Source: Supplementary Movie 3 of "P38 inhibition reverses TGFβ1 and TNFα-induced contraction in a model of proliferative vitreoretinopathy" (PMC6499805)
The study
The authors culture retinal pigment epithelial (RPE) cells from adult human donor eyes, replate them to mimic cells dislodged from their monolayer, and test how the cytokines TGFβ1 and TNFα, alone or together, affect them.

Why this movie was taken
It is one of a set comparing control medium, TGFβ1 alone, TNFα alone and both together; this one is TNFα alone. Cells were seeded at 100,000 per well on an uncoated 24-well plate in medium with 3% serum; 24 h later 10 ng/ml TNFα was added and imaging followed. Single panel, phase contrast, no fluorescent marker. One image every 30 min; the total is given as 72 h in the text and 96 h in the methods, and the file has 150 frames. No clock is visible in the first or last frame; the scale bar in the first frame is 300 µm.

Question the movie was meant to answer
How do the shape, arrangement, number and movement of adult human RPE cells change, if at all, over days in TNFα alone?

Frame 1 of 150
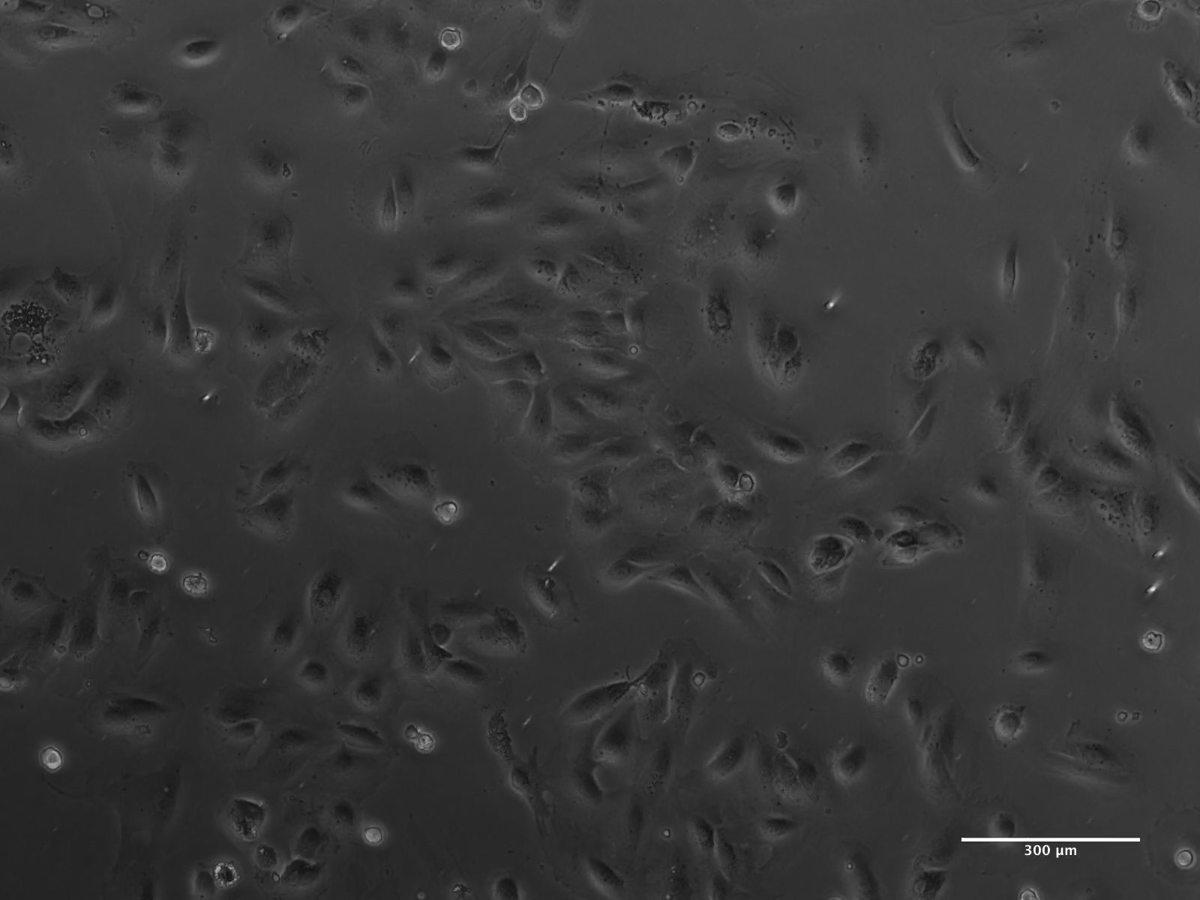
In the eye, retinal pigment epithelial cells form a quiescent, polarised, pigmented sheet, joined by tight and adherens junctions, that supports the photoreceptors. Retinal tears or surgery can dislodge them, and in proliferative vitreoretinopathy the loose cells migrate, divide and help build contractile membranes on the retina. Replating adult donor cells mimics that loss of neighbours. TNFα, an inflammatory cytokine found in affected eyes, is known from other work to act through its receptors on NF-κB and MAP kinases, changing adhesion, motility and survival. The movie asks what it does without added TGFβ1, although the 3% serum supplies some growth factors of its own.

A day after seeding, the cells have attached and spread but have not rebuilt an epithelium. They lie singly or in loose groups with wide bare plastic between them, and no continuous cobblestone sheet is visible. Their shapes are mixed: broad, flat cells with thin margins, compact ovals and some spindles, with the densest group near the centre partly aligned. Dark granules in several cells are probably retained melanin. The scattered round, refractile cells could be dying, poorly attached or in mitosis; one frame cannot distinguish these. With TNFα only just added, this is essentially the baseline.

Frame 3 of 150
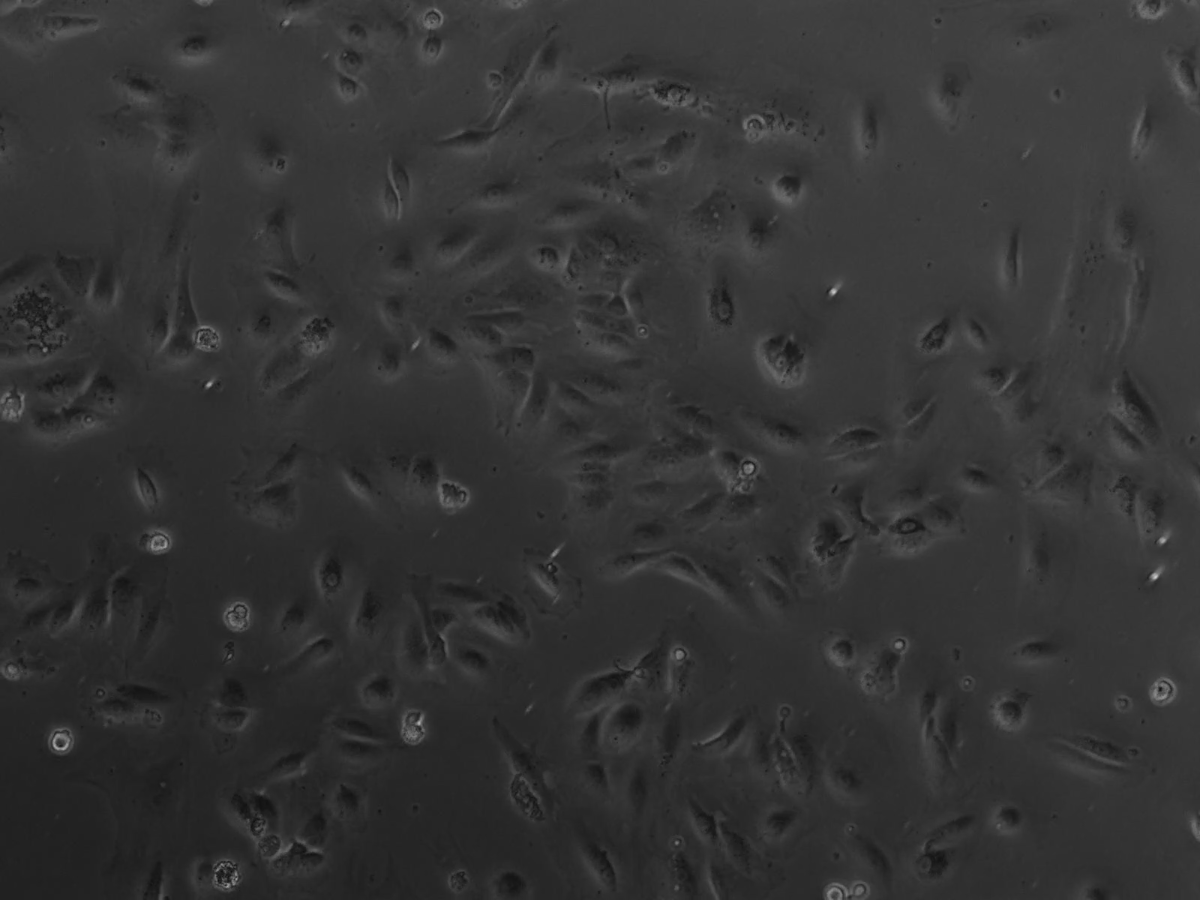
The cells are already motile and at least one pair is finishing division, but the population has not reorganised over this hour. Near the top of the central group, two touching, refractile round cells flatten within 30 min and are elongated spindles by an hour. That fits daughters rebuilding adhesions and re-spreading after mitosis, so some of the round cells noted earlier were probably dividing; the division itself was not seen.

Several other round cells stay round and lobed. One drifts tens of micrometres, suggesting weak attachment, and some are probably dying. At the left edge, a flat cell retracts into a granular, refractile ball, which could be death, detachment or mitotic entry. Among the sparse cells below it, an oval cell stretches out and trails a thin tail as it shifts, as expected for front-rear polarity driven by actin.

Wide gaps remain. It is too early to attribute these behaviours to TNFα, since freshly replated cells in serum may do the same.

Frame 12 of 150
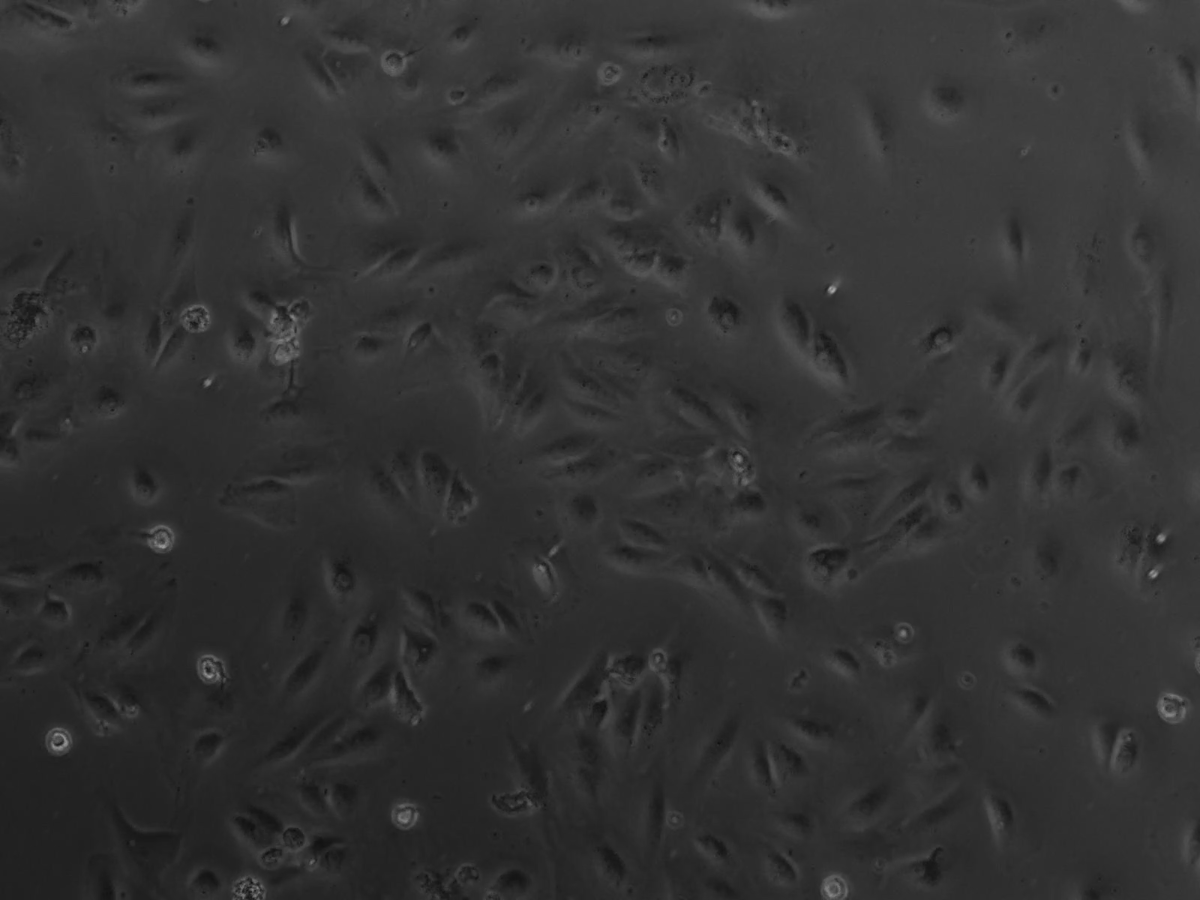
Over about 4.5 h the cells keep exchanging positions and reshaping without rebuilding a sheet. More cells now look elongated, and neighbours in the central group lie in short parallel rows, but wide gaps remain. Turnover of actin protrusions and adhesions probably drives this, with cell-cell junctions too weak or short-lived to hold neighbours together.

Rounding proves partly reversible. A compact, dark-granuled cell right of the central group stretches into a spindle within about an hour and later lies beside a parallel one. The left-edge ball seen earlier is soon gone, with flatter cells in its place, so that retraction need not have been death. Other cells stay round throughout; one puts out a short process without spreading, another drifts.

Left of the centre, a granular cell spreads irregularly, then within 30 min becomes a refractile, lobed cluster trailing a thin strand. Blebbing and detachment, perhaps death, would fit. The heavily granular mass at the left edge also compacts. Without the control, none of this can be assigned to TNFα.

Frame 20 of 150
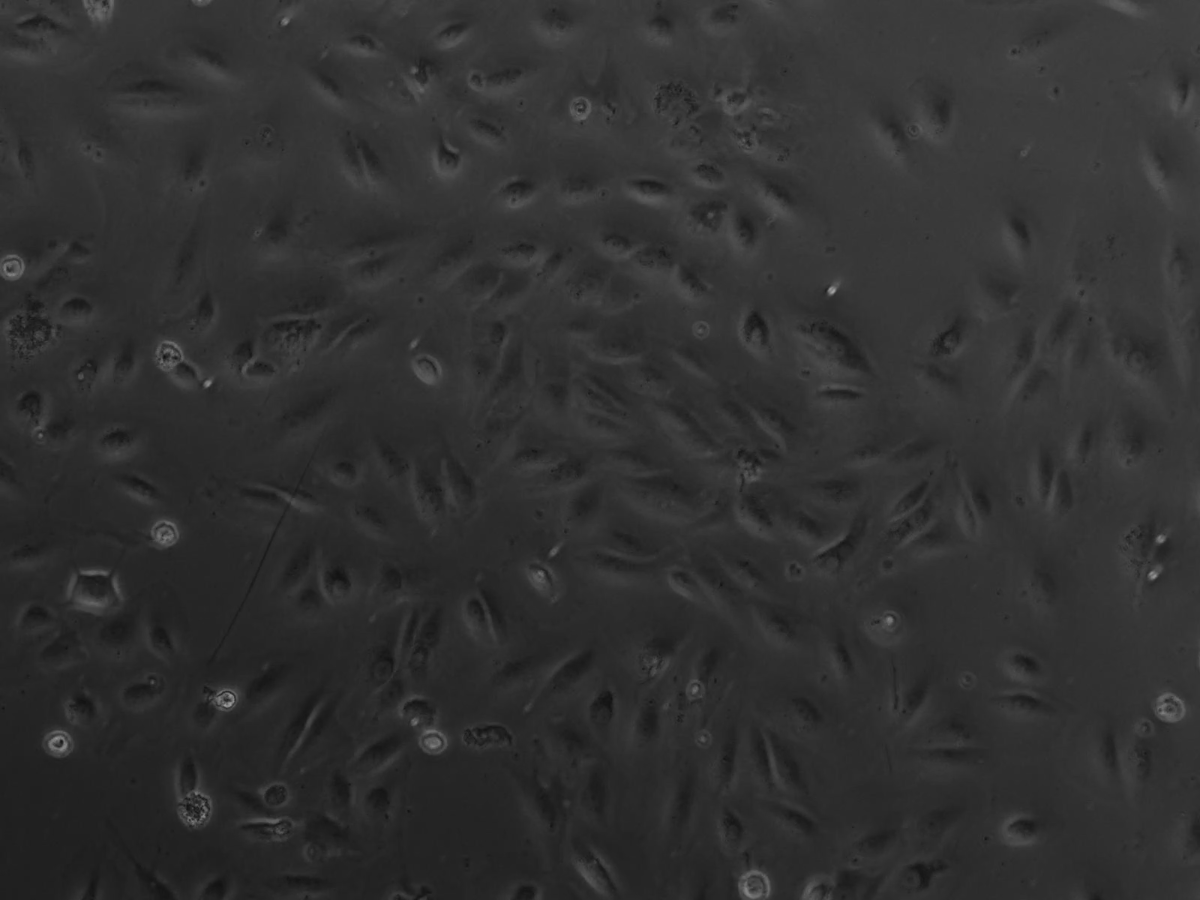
The cells keep contracting, re-spreading and changing neighbours over these 4 h, still without a sheet, and at least one probably divides. In the central group, a flat cell draws up within 30 min into a two-lobed refractile cluster held by straight strands; 30 min later two separate cells lie there and flatten apart. Release of most adhesions, rounding and cytokinesis fit this better than contraction alone.

The granular cell left of the centre, which I read as blebbing or perhaps dying, corrects that view: within 30 min it is compact and oval, and it then flattens into a broad granular cell and stays attached.

Near the left edge, a broad, thin cell draws in within 30 min to a polygon with bright, concave sides. Its corners are probably held by retraction fibres while actomyosin tension pulls the cortex in, as at mitotic entry or in contraction alone.

Below the centre, a fan of cells converging on a refractile tip disperses into separate spindles, so contacts remain temporary. Several round cells never spread. TNFα's role remains unresolved.

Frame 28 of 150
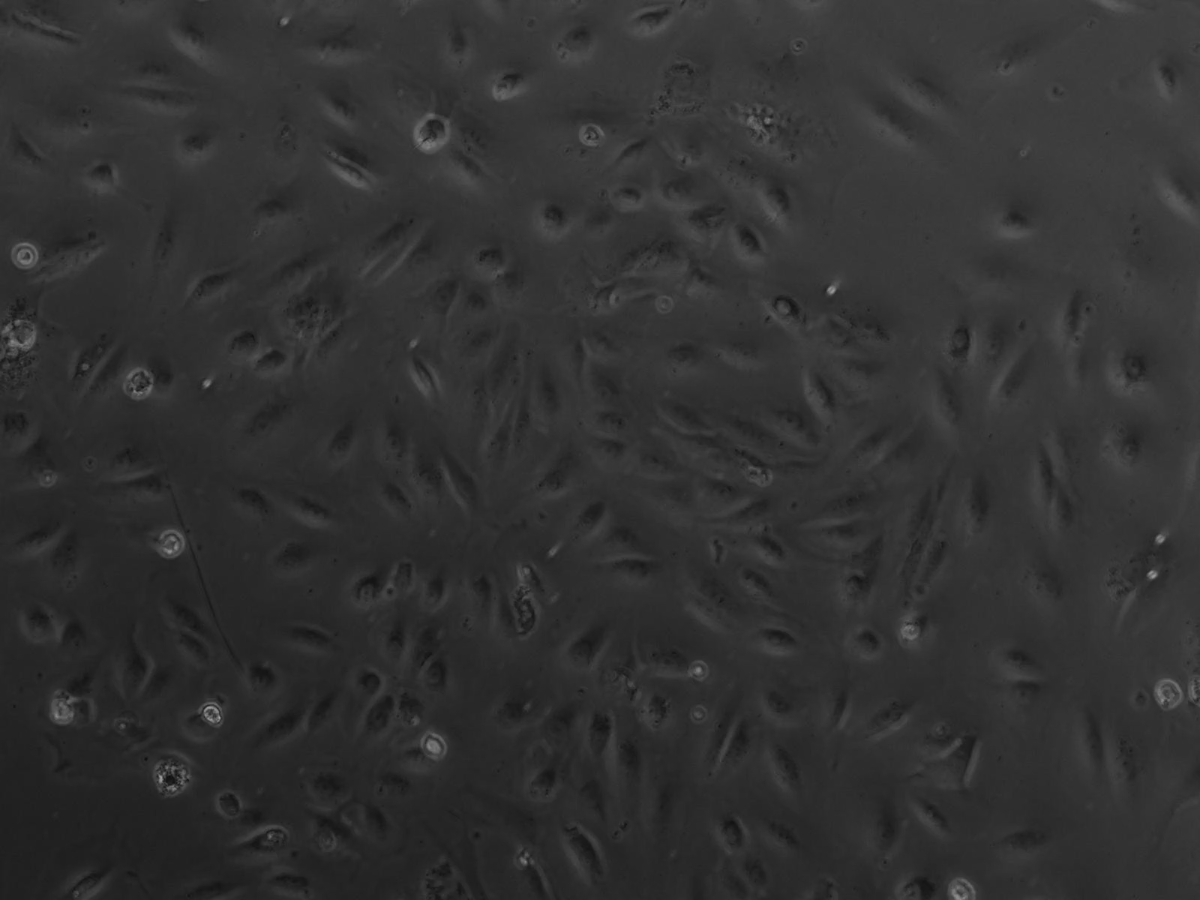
The cells keep reshaping over these 4 h, and some of the abrupt contractions now look like entry into division; no continuous sheet forms. Below and left of the centre, a cell draws into a bright, concave-edged body, and within an hour two dark ovals lie apart in its place and stay separate: rounding, cytokinesis and re-spreading are the best explanation.

The polygonal cell near the left edge may have done the same. Within 30 min two dark bodies lie joined by a bent, bright strand, and 30 min later two compact cells sit about 100 µm apart, then flatten. Division is likely, though one body could be a neighbour. The refractile cluster that soon appears against a small round cell below is a separate event, also gone within 30 min.

Other cells pull in to bright edges, most recently toward the lower right. Near the top, an irregular granular cell rounds up over about 2 h and stays rounded; mitotic entry or loss of adhesion are both possible.

Right of centre, spindles line up in long, narrow files. The upper-right gap stays open.

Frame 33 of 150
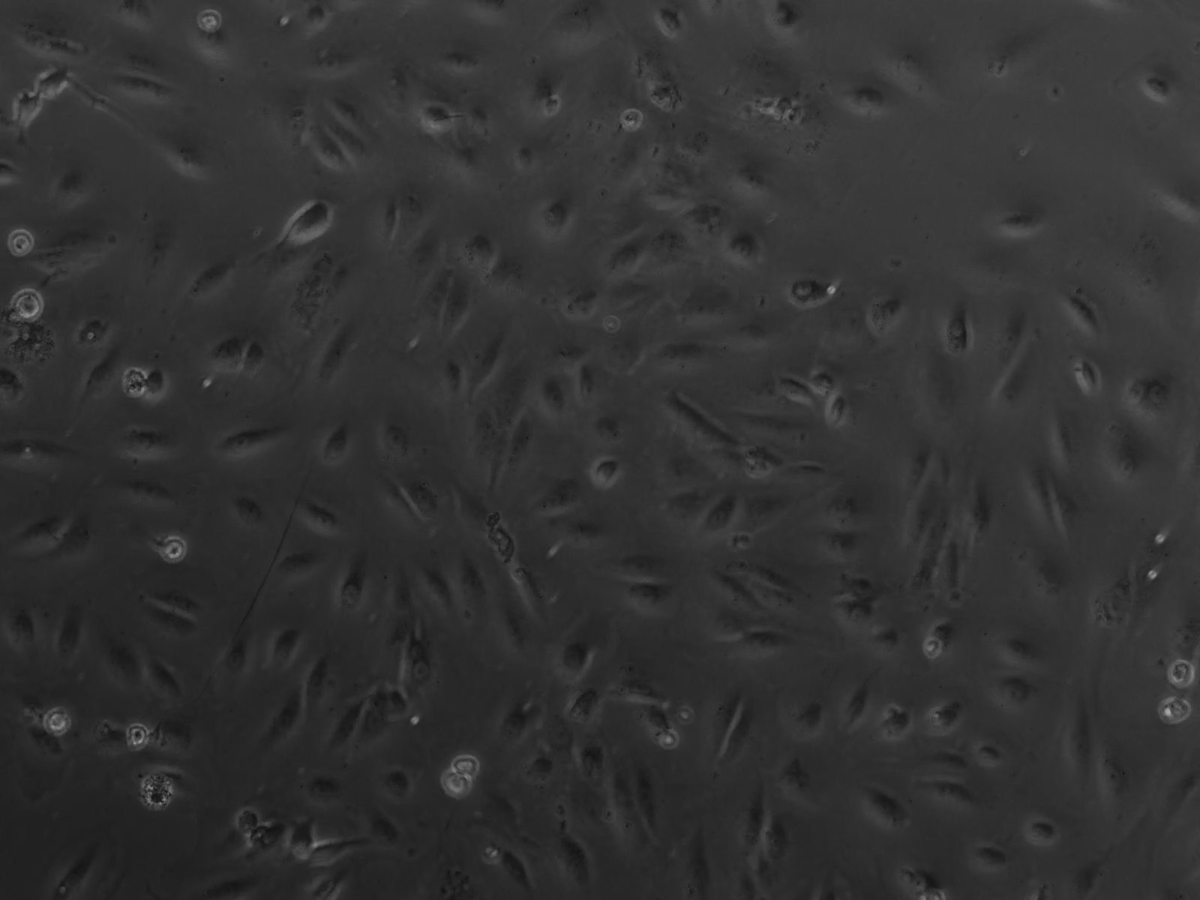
Cell division now shows clearly among the contractions of these 2.5 h. Near the lower edge, right of centre, a flat cell becomes two touching, refractile round cells within 30 min, and 30 min later they are separate flat ovals. Near the top, a granular cell draws into a teardrop, then a two-lobed body, then two granular patches, so it probably divides too.

Upper left, a cell contracts into a bright-edged, concave-sided shape, and 30 min later a refractile teardrop with a tapering tail lies there. If this is the same cell, most anchors released while one held; mitotic rounding or contraction would both do this. Another cell contracts at the upper-left edge, while the angular lower-right cell is replaced by flatter cells.

The cell that rounded near the top loses its refractility as a single cell, so loss of adhesion now seems likelier than mitosis. Lower left of centre, a cell lying against a persistent round body rounds up beside it for about 1.5 h; this pair comes from two cells, not cytokinesis.

No sheet forms, and the upper-right gap persists.

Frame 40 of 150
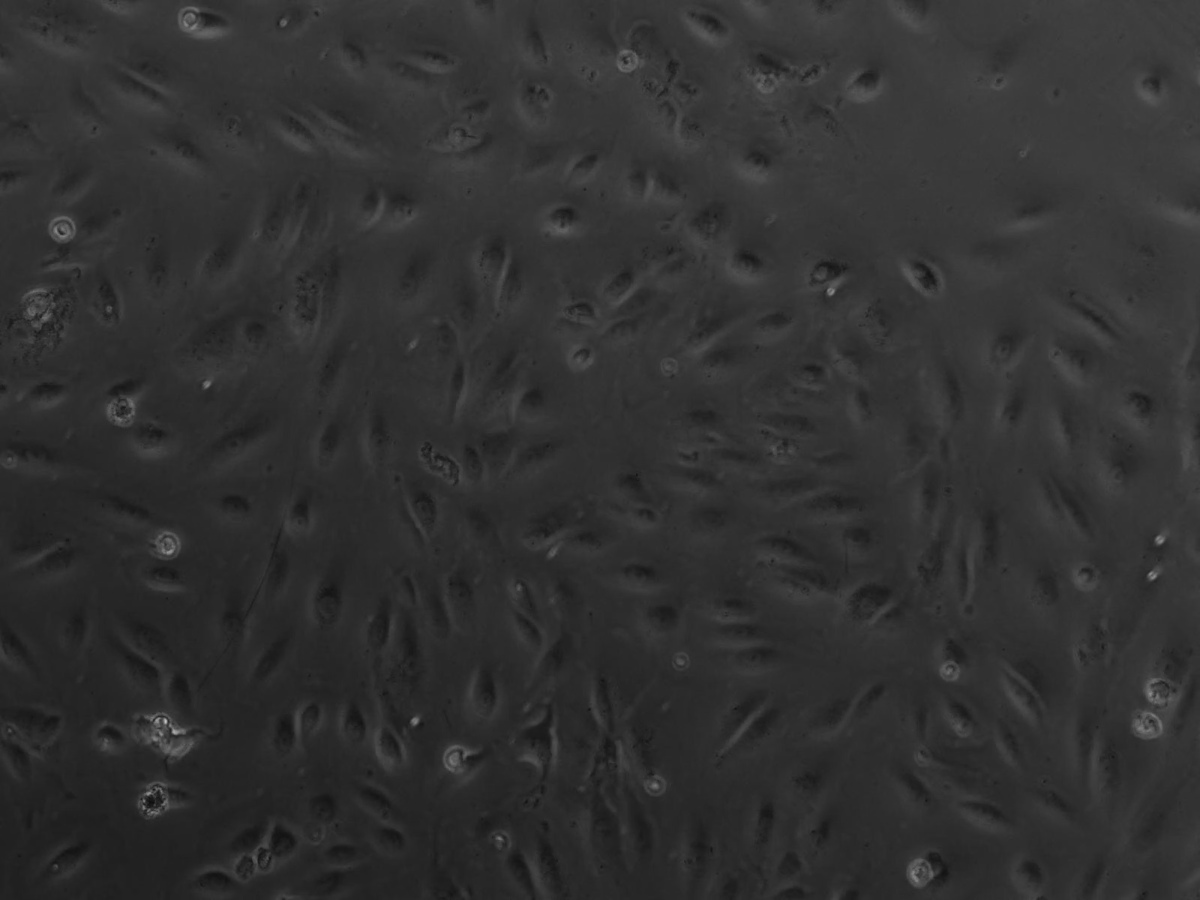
Over these 3.5 h several cells divide while the population holds only local alignment. The upper-left teardrop broadens into a notched refractile body, then splits into two cells lying side by side, one with a visible nucleus, so its contraction was probably mitotic rounding. Near the right edge, a granular cell becomes a tailed refractile body and within 30 min is two smaller cells, which move apart.

In the lower left, a flat cell beside a round one has just collapsed into a ragged, refractile shape with thin strands, probably retraction fibres at surviving adhesions. Below the centre, another cell has drawn up concave edges. Either mitotic entry or contraction alone could follow this path: from other work, interphase rounding also uses actomyosin and leaves retraction fibres (PMC10165398).

Lower left of centre, the cell that had rounded against a round body flattens again and leaves that body beside it. The contracted cell at the upper-left edge is replaced by thin, flat cells within 30 min. Other round cells remain unspread.

Central spindles form short parallel rows, but no sheet forms and the upper-right gap stays open.

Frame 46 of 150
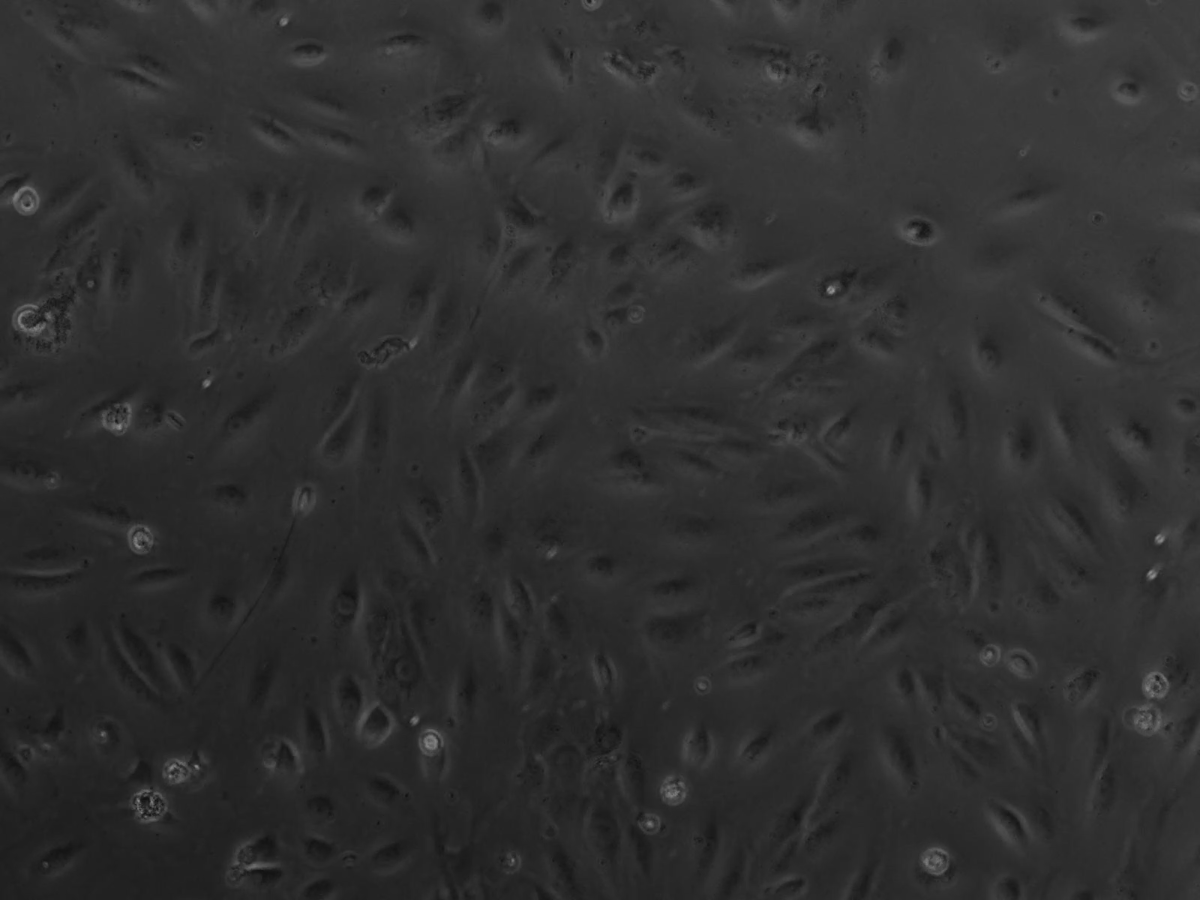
Three cells divide in these 3 h, each passing from contraction to two daughters within about an hour and a half. Left of the centre, a flat cell becomes a refractile oval, rounds, then shows two touching lobes; by 1.5 h two cells lie in its place, and they elongate and draw apart over the next hour. Rounding, cytokinesis and re-spreading can therefore be followed here.

Below the centre, the cell with concave edges becomes two touching, refractile round cells within 30 min, then two flat ones. In the lower left, the ragged, folded cell gives way within 30 min to two dark ovals joined by a bright seam, so its collapse was probably mitotic rounding rather than a failure of its anchors; the round body beside it is a bystander.

In the upper group a cell has just drawn up bright edges, which could be either mitotic entry or contraction. A small body at the end of a long, persistent strand becomes more refractile. A granular, worm-like mass moves steadily toward the top between spindles, probably pigment or debris carried by a cell.

The upper-right gap persists.

